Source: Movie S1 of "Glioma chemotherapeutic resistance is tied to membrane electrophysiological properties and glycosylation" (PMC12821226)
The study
The authors compare human glioma cells that differ in resistance to the drug temozolomide. They measure membrane properties and use DEP, in which non-uniform electric fields act on cells according to their intrinsic properties, to sort live cells without labels.

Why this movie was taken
It shows the HOAPES microfluidic sorter running with D54 glioblastoma cells. Cells are in low-conductivity DEP buffer with 5 µM ROCK inhibitor, at 10 µL/min; the electrodes are driven at 7.5 V peak to peak, 500 kHz. Upstream, a post filter and an alignment section are designed to send cells in as two streams along the channel walls. The yellow chevron lines are the electrode array; the device has one inner and two outer outlet channels. No fluorescent marker is mentioned. Printed labels "DEP ON" and "DEP OFF" give the field state. The first and last frames show different parts of the device. No clock or scale bar is visible in those frames.

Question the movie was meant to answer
How do cells travel through the electrode region and outlets with the field on or off?

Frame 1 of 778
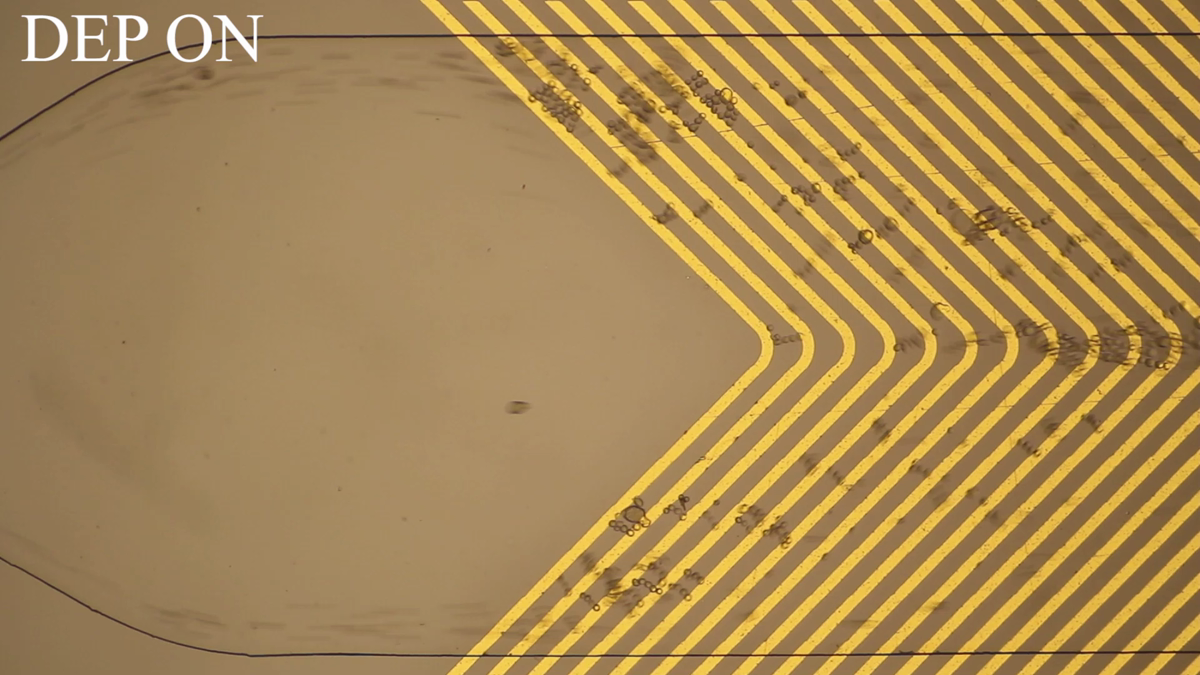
D54 glioblastoma cells, suspended and rounded, are being steered by how their own membranes and cytoplasm polarize. A cell's thin lipid membrane acts as a capacitor. At low frequency it shields the interior, but by hundreds of kilohertz, in low-conductivity buffer, the field typically reaches the more conductive cytoplasm. The cell then polarizes more strongly than the buffer and is drawn toward high field at electrode edges (positive DEP). Membrane area and folding, and cytoplasmic conductivity, set the strength of this response. The ROCK inhibitor probably limits actomyosin-driven blebbing and stress in these detached cells. Comparing field on with field off will test whether polarization, rather than flow alone, sets each cell's path and outlet.

The field is on and the cells are already responding. Before the array, they travel as motion-blurred streaks along both walls, leaving the middle nearly empty. Over the electrodes, many appear as sharp, round outlines, so they are probably slowed or held, and they gather in clusters and short chains, perhaps through attraction between neighbouring induced dipoles. Cells also occupy the chevron arms and crowd at the downstream tips on the midline, consistent with drag sliding attracted cells inward along the slanted electrodes. Cell-cell adhesion could contribute to the clumps, and one frame cannot show the motion itself.

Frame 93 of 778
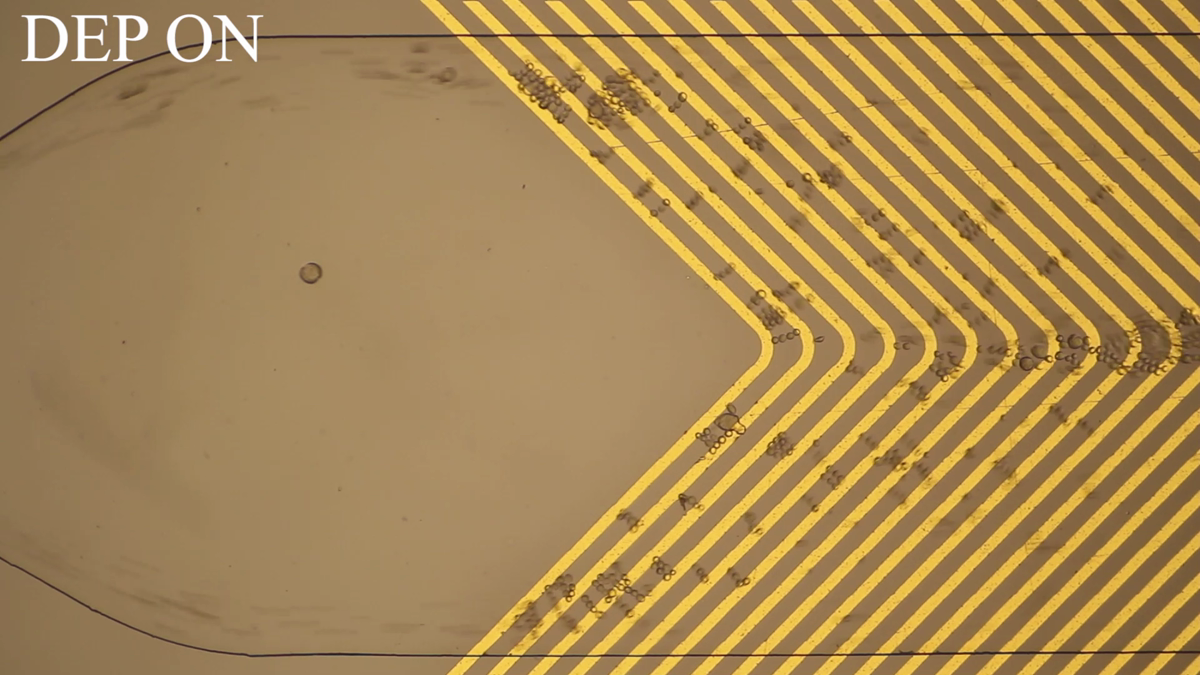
The D54 cells are sliding inward along the electrodes, as expected when polarization attracts them to high-field edges while drag keeps pushing them downstream. One large cell carrying a small group of neighbours follows the first chevron arm steadily toward the midline. On the opposite arm, another large cell moves obliquely, parallel to the electrodes, and reaches the tips partway through. So the earlier "held" is better read as slowed and guided: these cells are restrained across the electrode but not fixed to it. New cells keep arriving along the walls and replenishing the clusters, while the midline stays crowded.

Short chains tend to span the gaps, tilting with each arm and lying along the flow at the tips. This probable alignment with field lines favours dipole attraction over adhesion alone; chains of polarized cancer cells near electrodes have been modelled and seen elsewhere [PMC4094478].

A round cell, or possibly a bubble, drifts near the centre of the open chamber, ahead of the array and outside the wall streams. It outpaces the large-cell group but moves at only about a tenth of the speed of the wall streams, although no electrodes lie beneath it. It is therefore probably travelling close to the floor or ceiling, where flow is slow, so slowness alone does not prove electrical restraint.

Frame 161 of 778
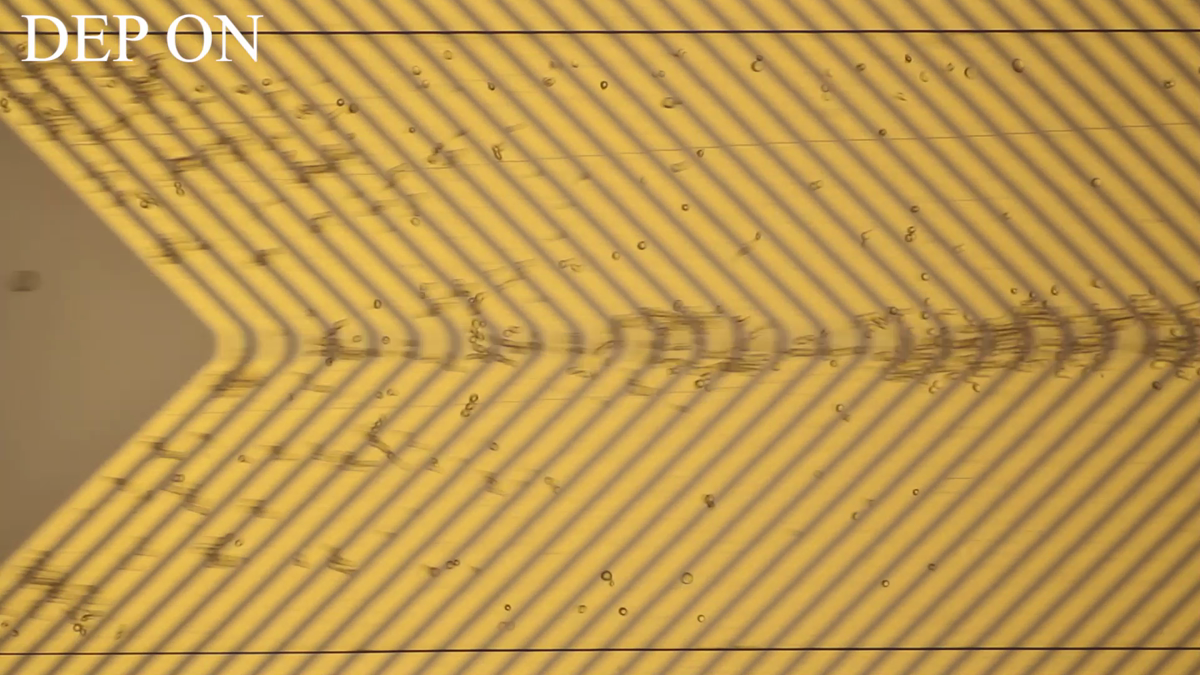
The slowed D54 cells are being gathered into one central stream, and each further electrode adds to it. Clusters over the first arms crept inward while the view was fixed, and the group with the large cell reached the first chevron tip. Farther downstream, clusters along the arms become sparse while the midline band thickens, so most strongly attracted cells are probably deflected within the first part of the array.

Now that the view is sliding downstream, sharpness reads the other way: cells slowed on the electrodes smear along with the metal, while cells moving at about the camera's speed look crisp. Many crisp, mostly single cells are scattered over both arms, even near the walls. They are apparently being swept along with little deflection. Some may polarize weakly, through differences in membrane or cytoplasm or lost viability, but others may simply ride too high above the electrodes, where the field fades.

The lone round object continues its steady drift toward the array but has not reached it, so its response remains untested.

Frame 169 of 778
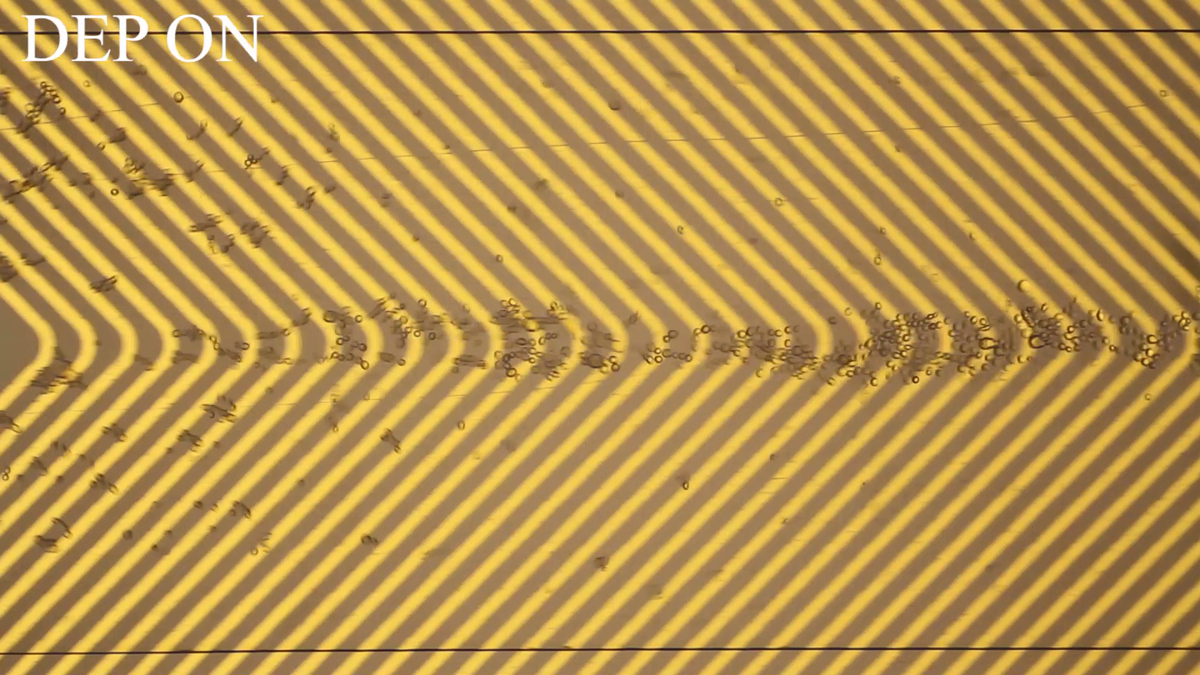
The midline band of D54 cells is a moving crowd, carried across one electrode after another while attraction keeps it narrow. The view is still sliding downstream, so cells that look crisp are travelling with it, at roughly one electrode spacing every two to three frames. Dozens of separate, round outlines in the downstream part of the band are crisp, whereas clusters on the first arms smear with the metal and so barely advance. At a tip the electrode lies across the flow, leaving little sideways guidance, and drag has to push each cell over one high-field edge after another. In the original design of this sorter the tips were rounded to weaken attraction and release cells [PMC6853802], which could explain why many move faster here than on the arms.

The band is patchy near the first tips and broader downstream, which fits cumulative delivery from the arms, although uneven loading could also contribute. Large and small cells share it, so size alone does not exclude cells from focusing.

Over the downstream arms, many single cells now appear as faint smears, supporting fast, weakly restrained travel. The lone round object left view before reaching the array, so its response remains unknown.

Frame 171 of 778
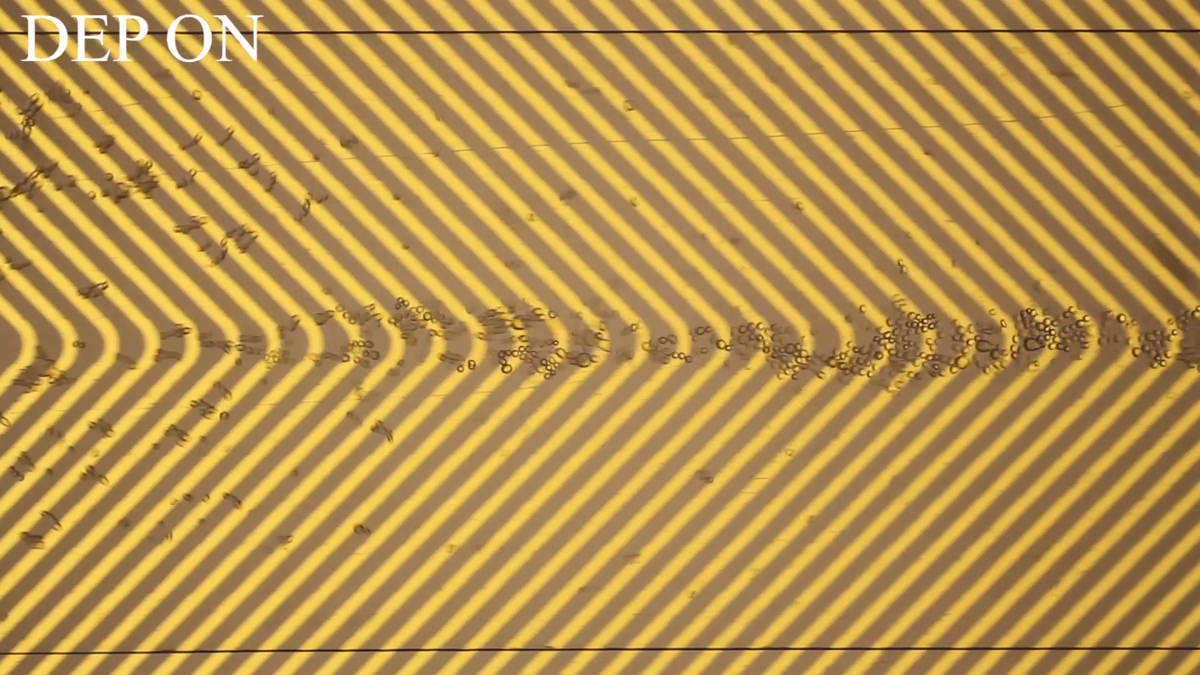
The D54 cells are travelling at three or more speeds. Measured against the electrodes, clusters on both arms barely advance, shifting slightly downstream and inward, as expected when attraction to the edges opposes drag and leaves sliding along the slant. Midline cells over the first few tips are similarly slow, still smearing with the metal. Farther downstream, most of the crowd, including large cells, keeps pace with the panning view, so it crosses successive electrodes several times faster.

Crowding may help release them: a cell lifted above its neighbours would feel weaker attraction and faster flow, though lower field at the rounded tips could do the same.

Single cells over the downstream arms are fastest. Several nevertheless drift slightly inward on both sides, suggesting weak or height-limited attraction rather than none.

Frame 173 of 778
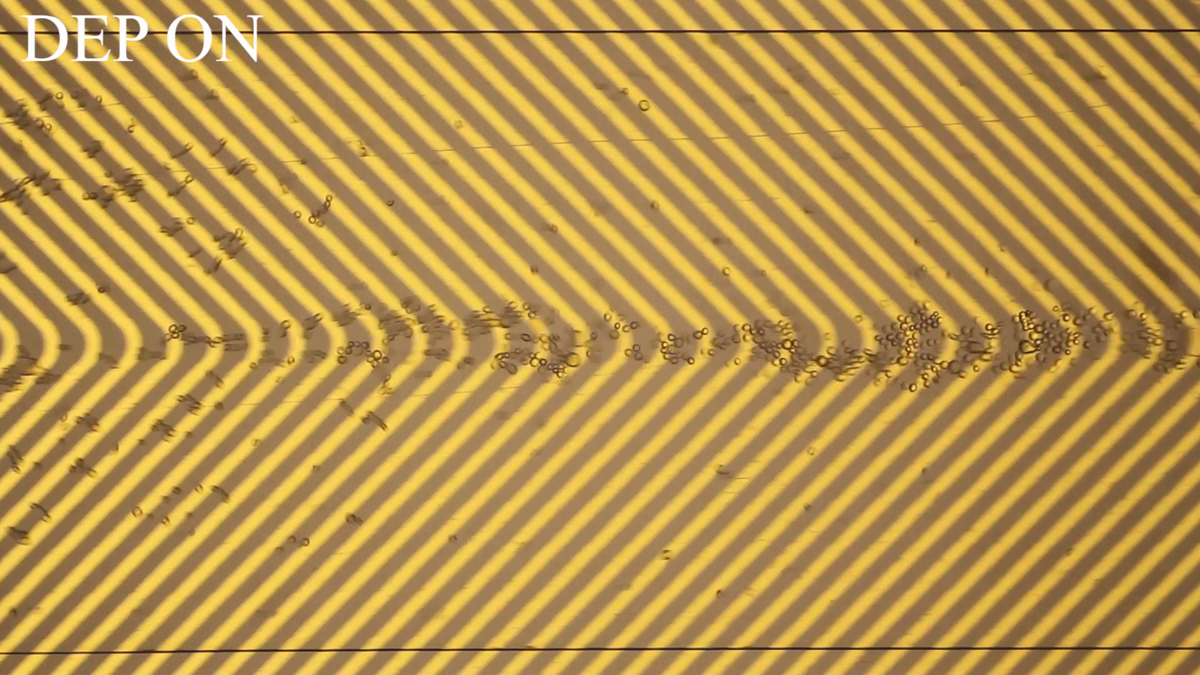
Some D54 cells are switching between slow and fast travel, so the speed groups in my last note are partly momentary states rather than fixed cell types. On one arm, a small chain that had been lagging with the electrodes now resolves into separate round cells and has advanced downstream relative to the metal. At an early midline tip, a small group does the same, moving from the gap onto the next electrode. Nearby clusters barely advance, so these are local releases rather than a general surge in flow.

This resembles stop-and-go crossing. Attraction probably holds a cell at a high-field edge until drag, perhaps helped by neighbours, carries it over a weaker stretch toward the next edge. Chain members moving together suggests that dipole attraction or adhesion couples them.

Downstream, the midline crowd stays focused while crossing electrodes, and scattered single cells still outrun it with little inward movement.

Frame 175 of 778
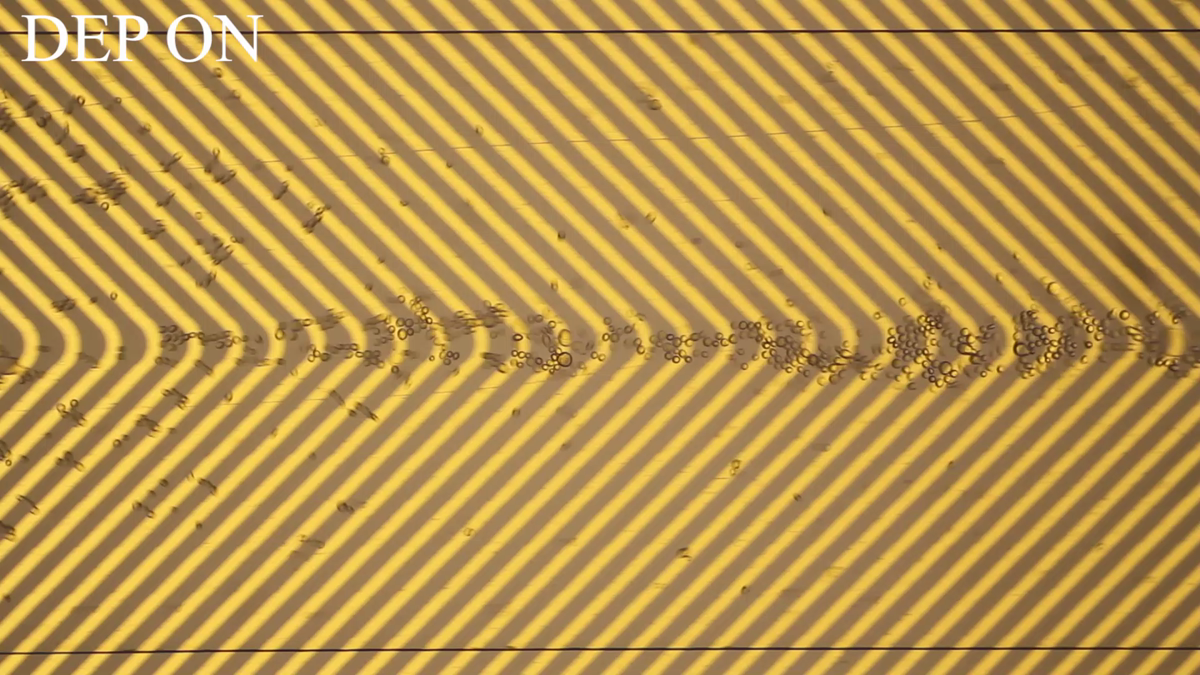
D54 cells are being caught again after release, which completes the stop-and-go cycle that the last note could only infer. The small chain that had come free on one arm moved farther downstream and inward relative to the metal. It now smears with the electrodes, so it has slowed again. At an early midline tip, the released group crossed into the next gap and also slowed. A few cells just ahead of it now look crisp as they cross the following tip. Arriving neighbours may dislodge cells ahead by contact, field distortion or altered flow, though coincidence is possible.

Recapture argues that these cells stay polarizable and near the electrodes: release is probably a brief win for drag, not a loss of membrane integrity or a permanent rise out of the field. Larger clusters on the arms still creep inward, while the downstream crowd advances faster without leaving the midline, so cells can be released without losing focus.

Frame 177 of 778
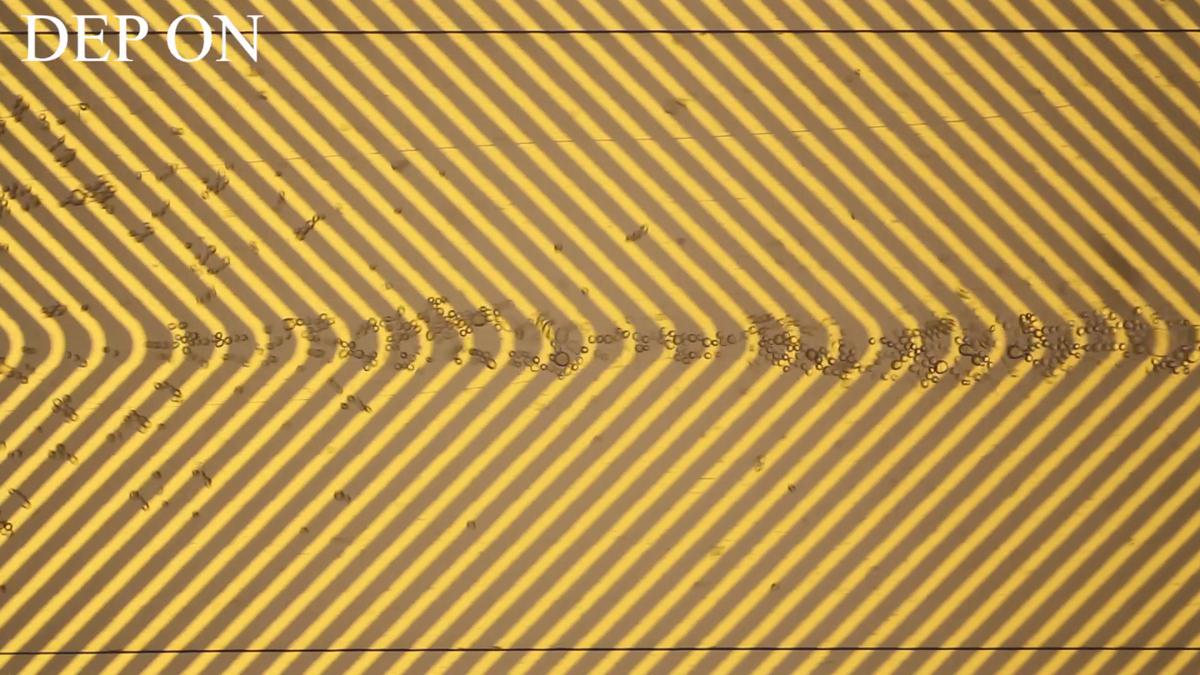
The D54 cells are repeating catch and release from one electrode to the next. An early midline group that had paused in a gap has come free again, resolving into round outlines and advancing about one electrode spacing. This fits a fresh contest between attraction and drag at each edge. On the arm, the recently recaptured chain stays together and slides downstream and inward, nearly parallel to the metal. Recapture therefore stops it crossing the electrodes freely but leaves sideways guidance intact. Clusters on both arms creep the same way.

Farther downstream, midline groups do not move in unison: one has closed on the crowd ahead, which advances less. Local bunching could follow from this stop-and-go travel, probably with crowding or contact slowing the cells in front. The band still stays focused. Scattered single cells outrun it, with only slight inward drift, so speed and deflection remain inversely related.

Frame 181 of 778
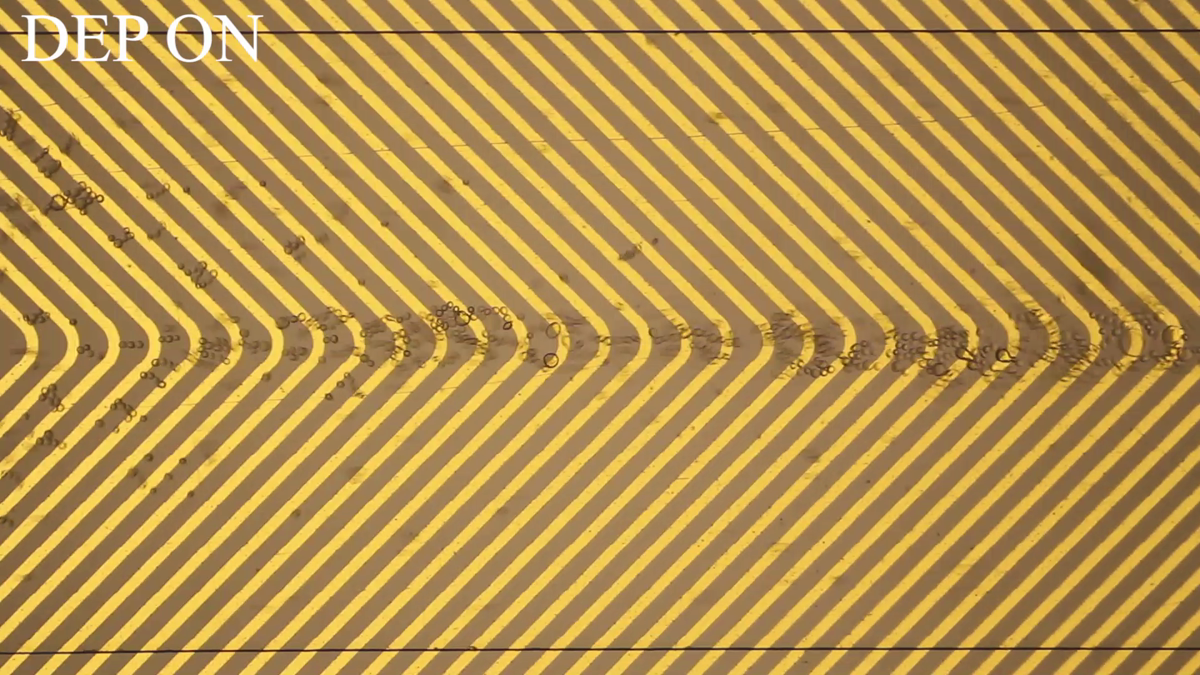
Slow D54 cells are still being guided inward while others stream past them, and the view has now slowed enough for sharpness to indicate restraint again. Clusters on both arms look crisp. They barely advance across the electrodes but creep toward the midline. A row of three cells stays lined up along the flow in a gap between early tips, as expected if induced dipoles hold a chain between opposing edges. The midline group just ahead has smeared and advanced about half an electrode spacing or more, so holding and release coexist a few cells apart.

Most of the downstream crowd is also smeared, confirming that the focused band is moving rather than queued. Single cells over the downstream arms are now only faint streaks, the fastest travellers.

Two large cells near one midline tip look sharp beside blurred neighbours, suggesting a pause. Attraction scales roughly with cell volume but drag with radius, so size may favour capture. Large cells elsewhere moved with the crowd, though, so position and height matter too.

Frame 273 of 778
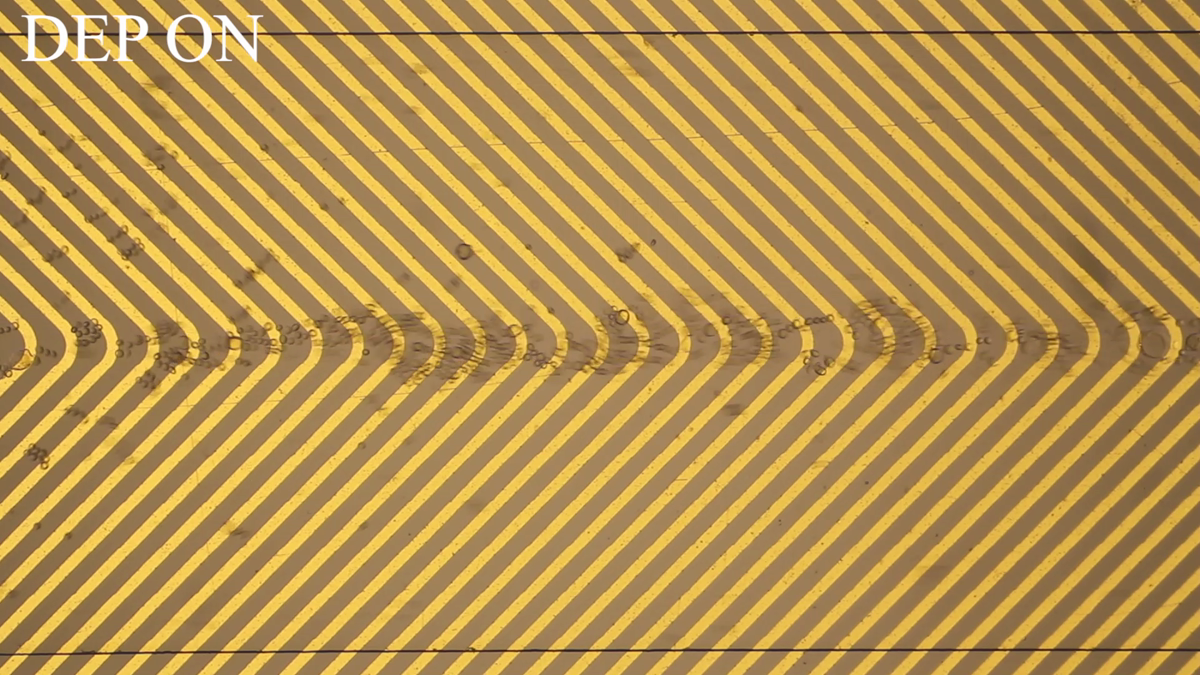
Attraction keeps guiding most clustered D54 cells into the midline, but one large cell shows that capture can fail. It first appeared with a small cluster on one arm. The cluster then slid inward and merged with the central band, while the large cell separated and crossed about ten electrodes at fairly steady speed, drifting inward by only about an eighth of its forward travel. It is still well off the midline. It probably rides above the strongest field or polarizes weakly; a bubble also remains possible.

Another large cell, in the midline band, advanced well under half as far. The paired large cells I called paused did not stay held, since at least one soon moved on. The biggest body of all behaves differently: a large, lobed cell with small companions, probably the group that slid along the first arm, comes into view at an early tip and then creeps less than half a spacing while packs stream past it. Size may therefore favour capture in some cells, but it does not decide it; height or electrical properties probably matter too.

The band remains focused but now shows gaps, and fewer clusters occupy the arms. Cells therefore probably leave in bursts, reflecting uneven supply and stop-and-go release.

